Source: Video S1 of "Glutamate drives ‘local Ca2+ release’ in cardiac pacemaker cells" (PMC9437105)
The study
The authors isolate pacemaker cells from the sinoatrial node of the rat or mouse heart and ask whether glutamate inside these cells has any part in their 'local Ca2+ release' (LCR), small calcium releases from the sarcoplasmic reticulum linked to spontaneous firing.

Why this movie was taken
It is the dual imaging of glutamate and calcium in living rat pacemaker cells. Cultured cells were infected with adenovirus to express the glutamate sensor iGluSnFR (green, brighter when glutamate is higher) and loaded with a calcium indicator (red, brighter when calcium is higher; most likely Cal-590, inferred from the colour). Three panels show the same field: left, red, labelled 'Local Ca2+ release'; middle, green, labelled 'Glutamate'; right, 'Merge', where overlap looks yellow. The images are 2D confocal, 63x oil objective. No drug or injection is mentioned for this movie. There are 291 frames; no clock or scale bar is visible in the frames supplied, and the frame interval is not stated.

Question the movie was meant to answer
How are the calcium and glutamate signals distributed in the cell over time, and is there any relation between them?

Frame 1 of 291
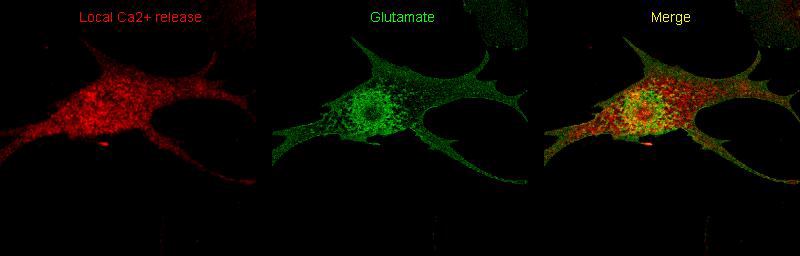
This pacemaker cell from the sinoatrial node would normally fire by itself. In the current view of these cells, membrane ion channels and the sarcoplasmic reticulum (SR) work as coupled clocks: SERCA loads the SR with Ca2+, and ryanodine receptors leak it back as LCRs late in diastole. That Ca2+ leaves through the Na+/Ca2+ exchanger, whose inward current helps carry the membrane to threshold. The experiment asks whether glutamate inside the cell is related to these releases.

In culture the cell has spread flat, with a broad body and several tapering processes. The Ca2+ indicator fills the body and, more weakly, the thinner processes, with mottled brighter patches but no wave front or sharply isolated release site in the body. Only a tiny protrusion just off the near cell edge is distinctly high in Ca2+. The body therefore looks to be between large Ca2+ events, though one frame cannot separate small LCRs from noise or uneven dye, or show whether it is firing.

iGluSnFR is strongest as a grainy ring around a dimmer centre, probably the nucleus, with scattered grains beyond it and a faint cell outline. The ring could mean glutamate-rich perinuclear compartments, but newly made sensor in the ER and Golgi would look similar. Overlap with Ca2+ is greatest near that ring, yet only changes over time can test a link.

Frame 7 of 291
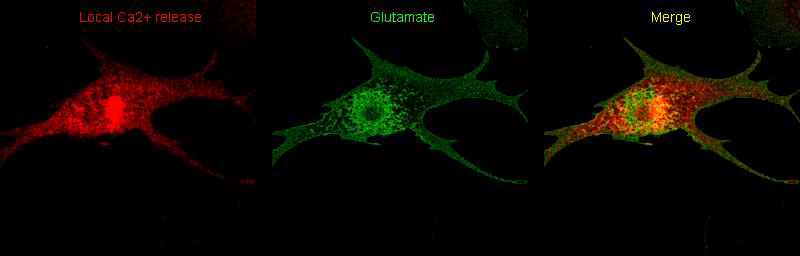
The cell has now opened a local Ca2+ release beside the probable nucleus, on the side nearest the deep notch between its processes. A small focus appears by frame 3, lengthens and brightens through frames 4 and 5, then broadens slightly and remains high through frame 7. Only a weak patch rises on the opposite flank and the processes show no matching rise, so this is not a whole-cell transient. The edge protrusion follows its own course: its Ca2+ peaks near frame 3 and has fallen by more than half at frame 7.

Probably a cluster of SR ryanodine receptors opened and recruited neighbours through Ca2+-induced Ca2+ release, while buffers, SERCA reuptake or sparse receptors limited the spread. IP3 receptors could also contribute. The persistence suggests continuing release or slow clearance, but display saturation hides the peak and the unknown frame interval prevents calling it a typical brief LCR.

iGluSnFR shows no clear matching rise. The release overlaps one side of its perinuclear ring, and the stronger overlap comes mainly from Ca2+. So far the link is spatial only.

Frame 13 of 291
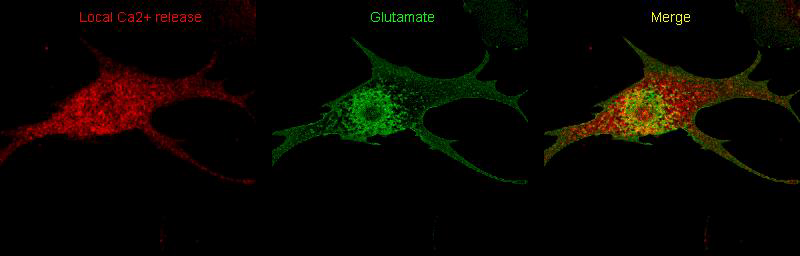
The cell has ended its local Ca2+ release and returned to a mottled, near-resting level. The focus beside the probable nucleus stays strong through frame 8. By frame 9 its lower end, toward the nearby cell edge, has cleared and left a compact core. That core fades through frame 10 and is hardly distinguishable by frame 11.

The ryanodine receptors have probably closed, helped by falling Ca2+ inside the SR, while diffusion, buffers and SERCA cleared the cytosol. Some Ca2+ could also have left through Na+/Ca2+ exchange. The cell body becomes more evenly mottled as the focus disappears, which fits dispersal, but no wave front crosses it and the processes do not light up. The release therefore stayed local, with no sign that it triggered a whole-cell transient.

iGluSnFR keeps the same perinuclear ring throughout. The overlap there weakens because Ca2+ falls, so this event shows no visible glutamate change following Ca2+, though a small one could be missed.

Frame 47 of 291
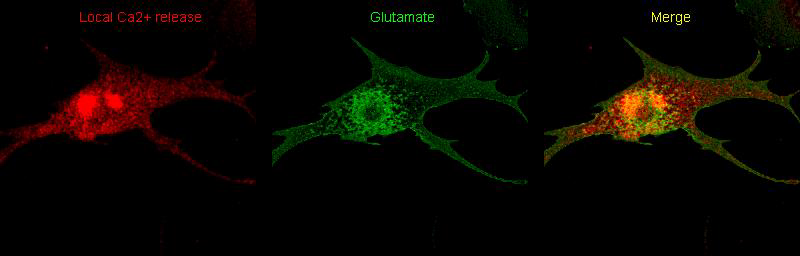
The cell is releasing Ca2+ locally again, and the active zone is now creeping around the probable nucleus. At frames 15 to 22 a compact focus sits on the side away from the near edge, with a weaker one at the opposite, edge-facing corner until frame 19; a small edge spot toward the notch follows at frames 21 to 25. After a short quiet spell, a small focus opens on the edge-facing side at frame 31, shifts to that corner by frame 36, and from frame 42 moves up the flank away from the notch, where it is large by frame 47. A site at the near edge fires alongside it (frames 40 to 47), and at frame 46 another focus opens on the far side, toward the notch. The processes stay dim.

This stepwise advance probably means that ryanodine receptors ahead are recruited by Ca2+-induced Ca2+ release from those behind. The earlier, isolated foci fit clusters firing alone once SERCA has refilled their SR, and chance ordering of such clusters is not excluded.

iGluSnFR keeps its ring and shows no clear rise at any site. Ca2+ releases thus recur within glutamate-sensor-rich territory, but perinuclear SR could explain that without a causal link.

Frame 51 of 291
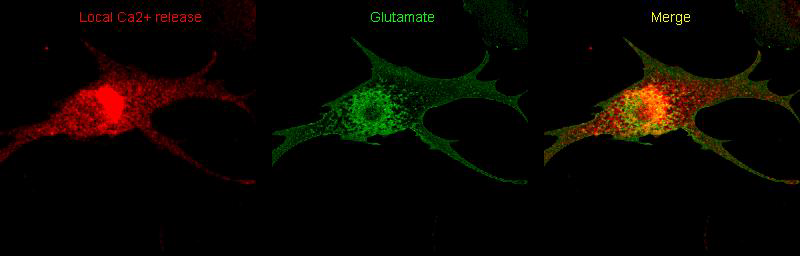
The cell carries its Ca2+ release onward around the probable nucleus, from the flank away from the notch, past the far side, to the notch side. The first focus touches the newer far-side one at frame 48, shrinks at frame 49 and has blended into the mottled cytoplasm by about frame 51; the near-edge site is already off by frame 48. The newer focus grows every frame into a broad band along the notch side, lengthening toward the near edge and overlapping where the first release occurred, so this SR has probably refilled.

Release has now advanced in one rotational sense since about frame 31, which favours recruitment of neighbouring ryanodine receptors over independent firing. The newer focus did open a short distance ahead of the older one at frame 46, so the spread may jump between clusters or pass out of the focal plane. Diffusion from a strong source could add to the band's growth. The processes stay dim.

iGluSnFR barely changes as Ca2+ falls on one side and rises on the other, so glutamate still does not visibly track these releases.

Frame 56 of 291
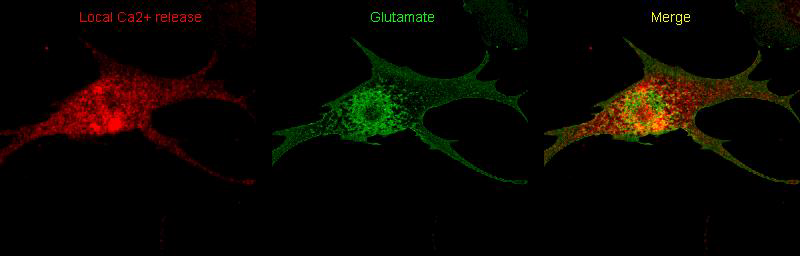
The cell is ending this release on the far side of the probable nucleus while its active zone moves on toward the near edge. The band holds through frame 52, narrows at its waist in frame 53, and splits by frame 54 into one focus beside the nucleus, away from the near edge, and a larger one by the notch. The first fades almost completely by frame 56. The second slides frame by frame along the notch flank toward the near edge as it shrinks, and a weaker spot opens ahead of it on the edge-facing side of the nucleus and strengthens.

Probably the ryanodine receptors in the middle closed first and became refractory while those ahead were still being recruited, so the release keeps the rotational sense it has had since about frame 31. Uneven clearance alone would not readily explain a new spot brightening ahead. The spread stays perinuclear.

The iGluSnFR ring looks the same as the Ca2+ band breaks up, so its overlap with Ca2+ shrinks because Ca2+ falls, again without a visible glutamate response.

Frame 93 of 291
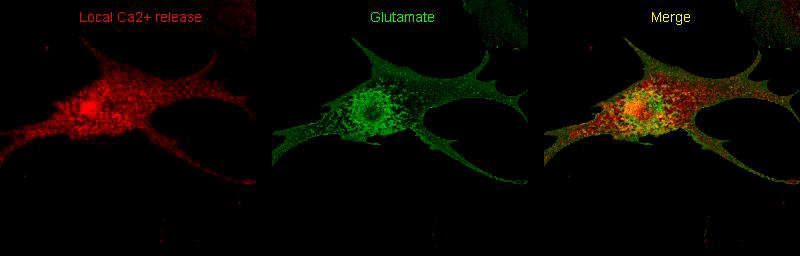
The cell finishes a full circuit of Ca2+ release around the probable nucleus and then starts new ones from repeated sites. At frames 57 and 58 the notch-side focus fades while a large focus grows at the edge-facing corner of the opposite flank, close to where the circuit began about 25 frames earlier; that corner is quiet by about frame 62. A focus then opens on the far side from the near edge at frame 63, moves to the notch side by frame 70 and clears by frame 74. The same far site fires again at frames 75 to 81. By frame 87 it lights once more together with the edge-facing corner, and activity then runs from that corner along the flank away from the notch, where a large focus stands at frame 93.

Return to the same two sites fits ryanodine-receptor clusters that reload and act as starting points, with Ca2+-induced Ca2+ release carrying some events onward. The tiny edge protrusion also brightens at frames 63 to 70, perhaps from local Ca2+ entry, its own stores or movement into focus.

The broad processes show no matching rise. The iGluSnFR ring stays essentially steady, so the stronger overlap at frame 93 again comes from Ca2+.

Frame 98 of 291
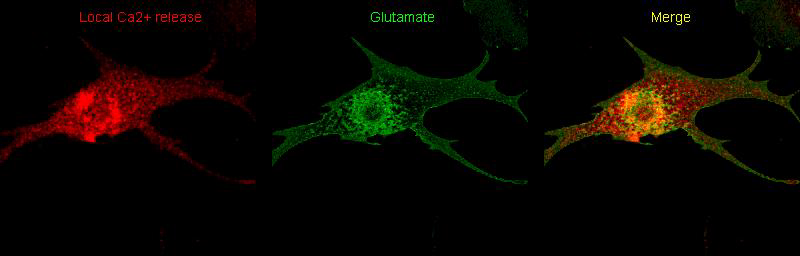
The cell adds a second active zone on the notch side of the probable nucleus while the first, on the opposite flank, is still releasing Ca2+. The first focus grows through frame 96, then shrinks by frame 98. A weak notch-side spot appears by frame 94 and lengthens into a band along the nucleus by frame 98, while two edge spots appear at frame 95 and strengthen; one is the near-edge site that fired at frames 40 to 47.

The overall order resembles frames 42 to 51, but the route differs. There the release passed around the far side; here the notch side opens directly opposite the active focus, with no visible bridge. Separate firing of a primed ryanodine-receptor cluster fits best, although Ca2+ crossing out of focus, or over the nucleus, could also have triggered it. The edge spots may be release from SR under the membrane, where Na+/Ca2+ exchange could sense it, or local Ca2+ entry.

The processes stay dim, and the iGluSnFR ring does not visibly change even with several sites active together.

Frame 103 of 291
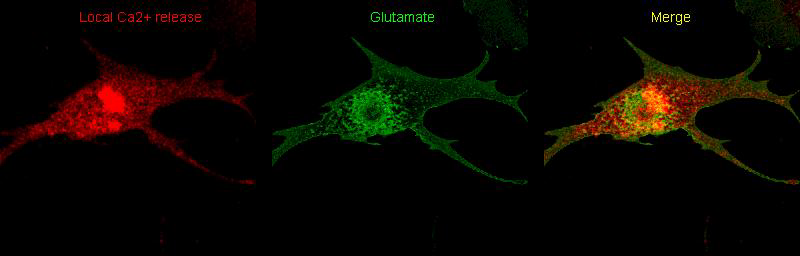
The cell has completed the handover to the notch side of the probable nucleus, and the release is now breaking up. At frames 98 and 99 Ca2+ almost rings the nucleus. The notch-side band then thickens through frame 100, while the opposite focus and the edge patch fade, blending into the mottled cytoplasm by about frame 101. The band splits into a large focus beside the nucleus and a smaller one nearer the edge, which shrinks by frame 103.

This time the focus farther from the edge outlasts the other, so the release retreats away from the near edge, opposite to frames 53 to 56. Direction is therefore not fixed by the anatomy of this territory; it probably depends on where release starts and on which SR has reloaded. The large focus hardly changes over the last three frames, suggesting continuing release or slow clearance, though saturation could hide a decline.

The processes stay dim, and the iGluSnFR ring shows no matching rise or redistribution.

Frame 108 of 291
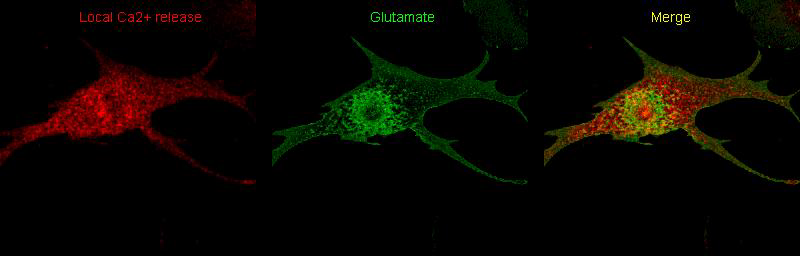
The cell has ended this release, and the last Ca2+ to clear lies over the probable nucleus itself. The large focus beside the nucleus holds through frame 104, falls at frame 105, is faint by frame 106 and has gone by frame 107, with the smaller edge-side focus fading ahead of it. Such a fall suggests the remaining ryanodine receptors closed nearly together, probably as local SR Ca2+ ran low, although saturation may have hidden an earlier decline.

As the flank clears, a weaker patch rises over the nucleus, is highest at frames 106 and 107 and is still clear at frame 108. Ca2+ may have entered through nuclear pores. In rat ventricular myocytes nuclear Ca2+ lags and decays more slowly than cytosolic Ca2+, since it probably must diffuse out before SERCA can take it up (PMC6373492), but signal from SR above or below the nucleus could look the same. The rest of the body evens out without a wave, consistent with dispersal.

The iGluSnFR ring shows no clear change that follows the Ca2+ collapse.

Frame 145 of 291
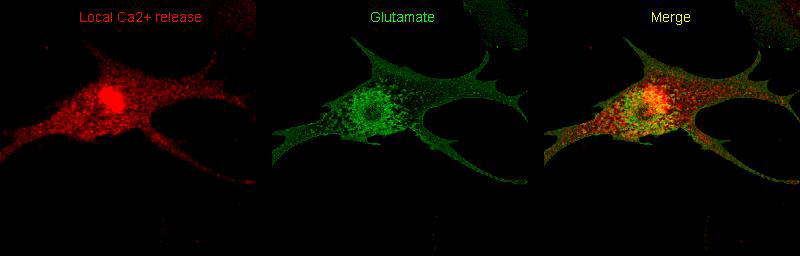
The cell passes through weak, scattered releases and then fires a large one beside the probable nucleus. Small foci show together at frames 113 to 117 at the edge-facing corner and on the far side from the near edge, the same two sites that lit at frame 87. Activity then shifts up the flank away from the notch (frame 120), with a second focus on the edge-facing side (frames 122 to 126). A spot lights the process beside the notch at frames 130 to 136, so the processes are not silent: this one can raise Ca2+ locally, through its own SR or Ca2+ entry. At frame 139 the near-edge site fires for a third time, after frames 40 and 95; the separate tiny protrusion stays dark.

The large release opens on the notch side at frame 140, grows every frame and spreads away from the near edge by frame 145. Weak events probably fail to recruit neighbouring ryanodine receptors until the SR reloads. Large releases near frames 7, 51, 100 and now 145, about 45 to 50 frames apart, hint at such a cycle.

iGluSnFR shows no matching change at any site, even under the large release.

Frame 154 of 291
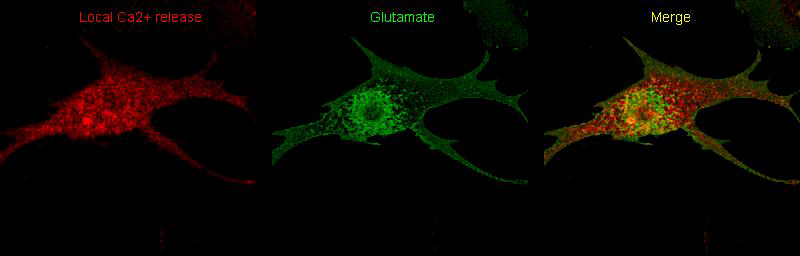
The cell shuts down its large release and passes activity to two small sites on other flanks of the probable nucleus. The big focus holds through frame 147, then loses its sharp border at frame 148. It is a faint patch at frame 149, slightly farther from the notch, and has gone by frame 151. A fall this quick after a plateau suggests that its ryanodine receptors closed nearly together and that diffusion and SERCA then cleared the Ca2+.

As it fades, a small notch-side focus emerges at frame 149 and is clear by frame 151. A second appears by frame 153 at the edge-facing corner of the opposite flank and alone stays prominent at frame 154. The order far side, notch side, corner matches frames 48 to 58, but here the large focus drifts the other way and no band links the sites, so separate firing fits better than a travelling wave. Both foci stay compact, perhaps because SR Ca2+ nearby is still low, though few receptors may simply have opened.

The iGluSnFR ring follows neither the collapse nor the new sites.

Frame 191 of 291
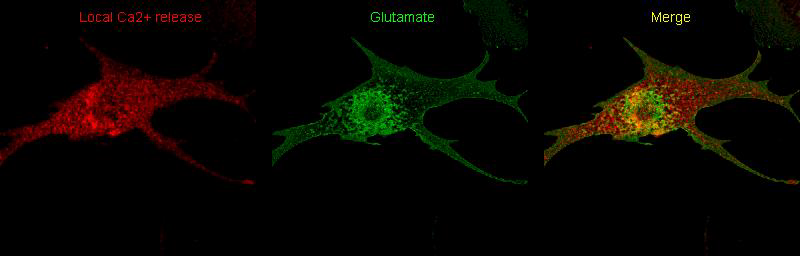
The cell runs two strong rounds of local Ca2+ release, each moving around the probable nucleus in the sense seen at frames 31 to 58. From frame 157 one focus climbs the flank away from the notch while another fires on the far side; they join at about frame 161, and only weaker patches remain by frame 166. A notch-side focus then opens at frame 172, grows, and splits at about frame 177. Its far-side part ends by frame 180, while the other part slides along the notch flank to the near edge and is gone by frame 186. The near-edge site fires meanwhile (frames 178 to 184), with smaller spots along that edge.

Growth ahead with clearing behind fits ryanodine-receptor recruitment followed by refractory SR, though ordered firing of separate clusters could look similar. Strong release at about frames 163 and 178, soon after 146, argues against my suggested regular 45-to-50-frame cycle; local reloading probably varies. The edge spots fit subsurface SR release, but Ca2+ entry remains possible.

At frame 191 only weak patches flank the nucleus, mostly away from the notch. The iGluSnFR ring stays steady throughout, so no glutamate change accompanies these rounds.

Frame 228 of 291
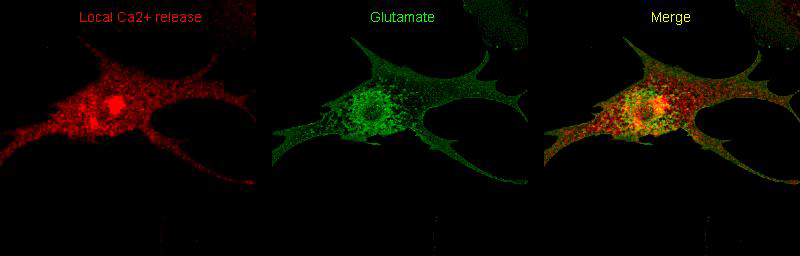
The cell keeps moving local Ca2+ releases around the probable nucleus, again mostly in one sense. A compact notch-side focus stands at frames 195 to 201. A second, on the opposite flank from frame 198, becomes a broad band by frame 202, shifts away from the near edge and fades at frame 206, just before a focus fires on the far side (frames 207 to 214). The near-edge site fires at frames 212 to 217, and the body is near rest at about frame 220. Release then restarts at the edge-facing corner at frame 223, strengthens along that flank through frame 226, and gives way to a large notch-side focus that opens at frame 226 and stands at frame 228.

The shift from flank to far side fits recruitment of neighbouring ryanodine receptors. The notch-side sites open across the nucleus from active flanks, so some clusters probably reload and fire on their own.

The tiny edge protrusion brightens at frames 194 to 203 while its iGluSnFR outline stays steady. That weakens my earlier focus-movement explanation and favours a real local Ca2+ rise, from entry or local stores.

The perinuclear iGluSnFR ring again shows no matching change, including at the repeatedly active notch-side site.

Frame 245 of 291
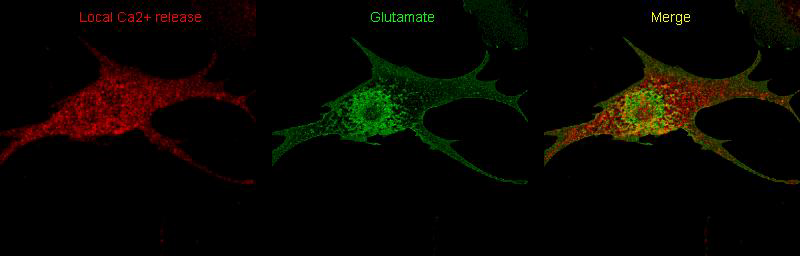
The cell appears to send this release outward along the perinuclear territory in two directions. The single notch-side focus at frame 228 becomes a two-lobed band by frame 231, and by frame 234 the lobes have separated around a cleared middle. One lobe disappears by frame 237, while the other shifts stepwise to the near edge, shrinks through frame 239 and leaves only a trace by frame 245.

Probably Ca2+ from the first ryanodine receptors recruited neighbours, while those in the middle closed and became refractory. That makes a short, aborted wave, much like the splits near frames 53 to 56 and 177 to 184, where the edge-going part also outlasted the other. Separate clusters firing in sequence remain possible. Depleted SR or sparse receptors probably stopped the spread, since the processes stay dim.

A weak streak across the probable nucleus outlasts the main foci, as at frame 107, consistent with slow nuclear clearance. The iGluSnFR ring stays steady as Ca2+ moves across and beside it, so no visible glutamate change accompanies the spread.

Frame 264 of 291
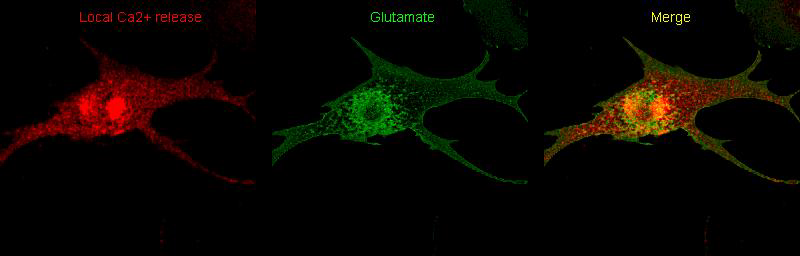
The cell now appears to send Ca2+ release around the probable nucleus, with two active zones moving in the same rotational sense. After a quiet spell with only a small near-edge spot at frame 251, a compact focus opens on the side away from the near edge by frame 255. It grows and shifts to the notch side by frame 264. A second focus, clear by frame 257 at the edge-facing corner, moves up the flank away from the notch and then away from the near edge. These are the two starting sites that lit together at frames 87 and 113.

Probably ryanodine receptors ahead are recruited by Ca2+-induced Ca2+ release, while those behind close and become refractory, so each wave keeps its direction within perinuclear SR. The sense is the one seen at frames 31 to 58, 157 to 184 and 198 to 214, which makes chance ordering of separate sites less likely, although it is not excluded.

Spread stays perinuclear apart from patches at the near edge. The iGluSnFR ring shows no matching wave, despite sharing this territory.

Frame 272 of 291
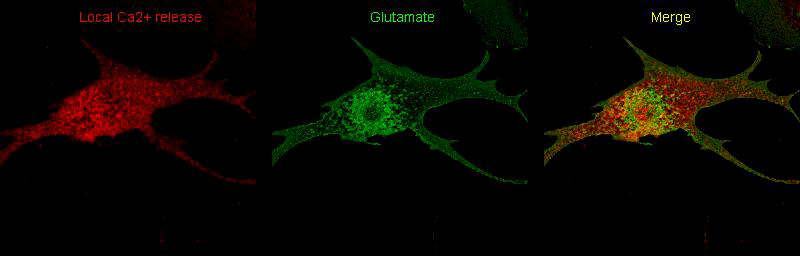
The cell carries the notch-side release a little further around the probable nucleus before both active zones die out. The notch-side focus stays large through frame 265, then shrinks toward the near edge by frame 267 as a new focus opens on that edge-facing side. The edge patch nearest the notch fades while the recurrent near-edge site, farther from the notch, lights up at frame 266. This progression supports ryanodine-receptor recruitment with refractory SR behind, although ordered firing of separate sites remains possible. The other focus moves away from the near edge and out from the nucleus, so its path is not strictly circular.

As the flanks clear, a patch over the nucleus is highest at frame 269 and fades through frame 272, again consistent with Ca2+ leaving the nucleus late, or with SR above or below it. The edge site is then the brightest left, and at frame 272 the rest of the body is almost evenly mottled. The first wave may have stopped on reaching SR depleted by the second. The edge site's persistence suggests continuing subsurface release or Ca2+ entry.

The iGluSnFR ring shows no visible change during the spread or collapse, leaving the link to glutamate spatial only.

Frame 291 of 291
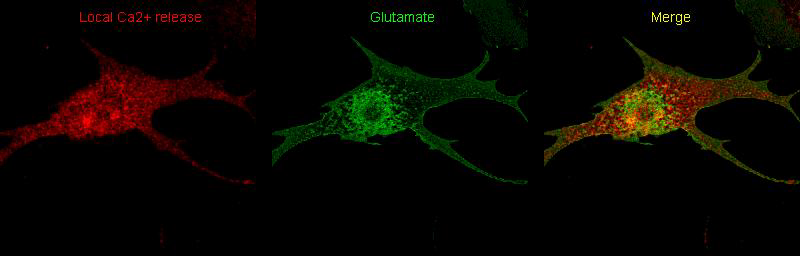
The cell is still releasing Ca2+ locally as the movie ends, so the lull at frame 272 was a pause. On the far side of the probable nucleus from the near edge, a focus present at frame 275 grows large by frame 278 and is a faint patch by frame 281. An edge spot toward the notch follows at frames 283 to 288. From frame 289 a focus grows at the edge-facing corner of the opposite flank, a repeated starting site where only a weak spot showed at frame 278, with a smaller one on the notch side at frame 291. Its SR has probably reloaded. No ordered spread links these foci, so travelling waves and separate firing probably both occur here.

Across the movie, iGluSnFR follows none of the releases: it changes by only about 0.2% on average under active sites, where Ca2+ signal roughly doubles, and otherwise fades about 4% overall, probably by bleaching. Ca2+ release and the sensor share perinuclear territory, but a steady signal need not mean steady cytosolic glutamate. Cytosolic glutamate, generally thought to be millimolar, would saturate the sensor, and the standard membrane-tethered form (PMC9129874) would face the outside or an organelle lumen. Glutamate could therefore still act as a steady background influence, which this untreated recording cannot test.

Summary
In the accepted model, SERCA loads the pacemaker cell's SR, ryanodine receptors release Ca2+ locally, and Na+/Ca2+ exchange turns some of that release into depolarising current. Here the cell repeatedly releases Ca2+ around its probable nucleus. A first notch-side event (frames 3–10) clears by about frame 12. Larger rounds follow near frames 42–58, 92–106, 140–149, 157–184, 198–214, 223–238 and 255–270, separated by weak or quiet spells such as frames 26–29, 220 and 246–253.

Many rounds travel. Release circles the nucleus once at frames 31–58, and moves in the same rotational sense at 157–184, 198–214 and 255–267; rounds near 93–105 and 140–149 break this pattern. Ca2+-induced Ca2+ release with refractory SR behind it probably explains the travel, while repeated starting sites reload and fire separately in other episodes. A near-edge site fires six times, at irregular intervals of about 33 to 55 frames, and one process lights briefly (frames 130–136). No whole-cell transient appears, so the movie does not link these releases to firing. The cell is still releasing at frame 291, while the iGluSnFR pattern stays constant apart from a slow 4% fade.

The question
The movie answers this partly. It shows distribution clearly: Ca2+ is released in shifting foci, most strongly in the same perinuclear ring where iGluSnFR is brightest, while iGluSnFR also shows scattered grains and a cell outline. The relation is spatial only. When Ca2+ signal roughly doubles at an active site, iGluSnFR there changes by about 0.2% on average; a 2% rise tied to release would have stood out. Stronger overlap in the merge comes from Ca2+ alone.

A saturated sensor would hide real changes, and the standard membrane-tethered sensor would face the outside or an organelle lumen rather than the cytosol. The ring may also reflect where sensor protein accumulates. A causal role for glutamate, including a steady background influence, remains untested because glutamate was not manipulated.

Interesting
First, release circulates around the nucleus, repeatedly in one sense (frames 31–58, 157–184, 198–214, 255–267), and sometimes splits outward (228–240). This could mean perinuclear SR is connected well enough to carry a wave around a ring, with refractory SR setting the direction. I am fairly sure of the repeated order and moderately sure it is propagation; faster 3D imaging with ryanodine-receptor labelling, then partial receptor block, could separate waves from ordered firing.

Second, a tiny edge protrusion lights up three times, at frames 1–7, 63–70 and 194–203, with a steady iGluSnFR outline. It is distinct from the near-edge site that fires at frame 139, and may be a separate Ca2+ compartment fed by entry or local stores. The recurrence is clear, the source unknown; removing external Ca2+ briefly, or depleting the SR, would distinguish them.

Third, Ca2+ over the probable nucleus peaks as the flanks clear and outlasts them (frames 106–109, 238–243 and 268–272). Ca2+ may enter the nucleus and clear slowly, as in rat ventricular myocytes (PMC6373492), perhaps influencing transcription. I am only moderately sure, since SR above or below could look similar; a nuclear-targeted Ca2+ sensor with a DNA stain would test it.

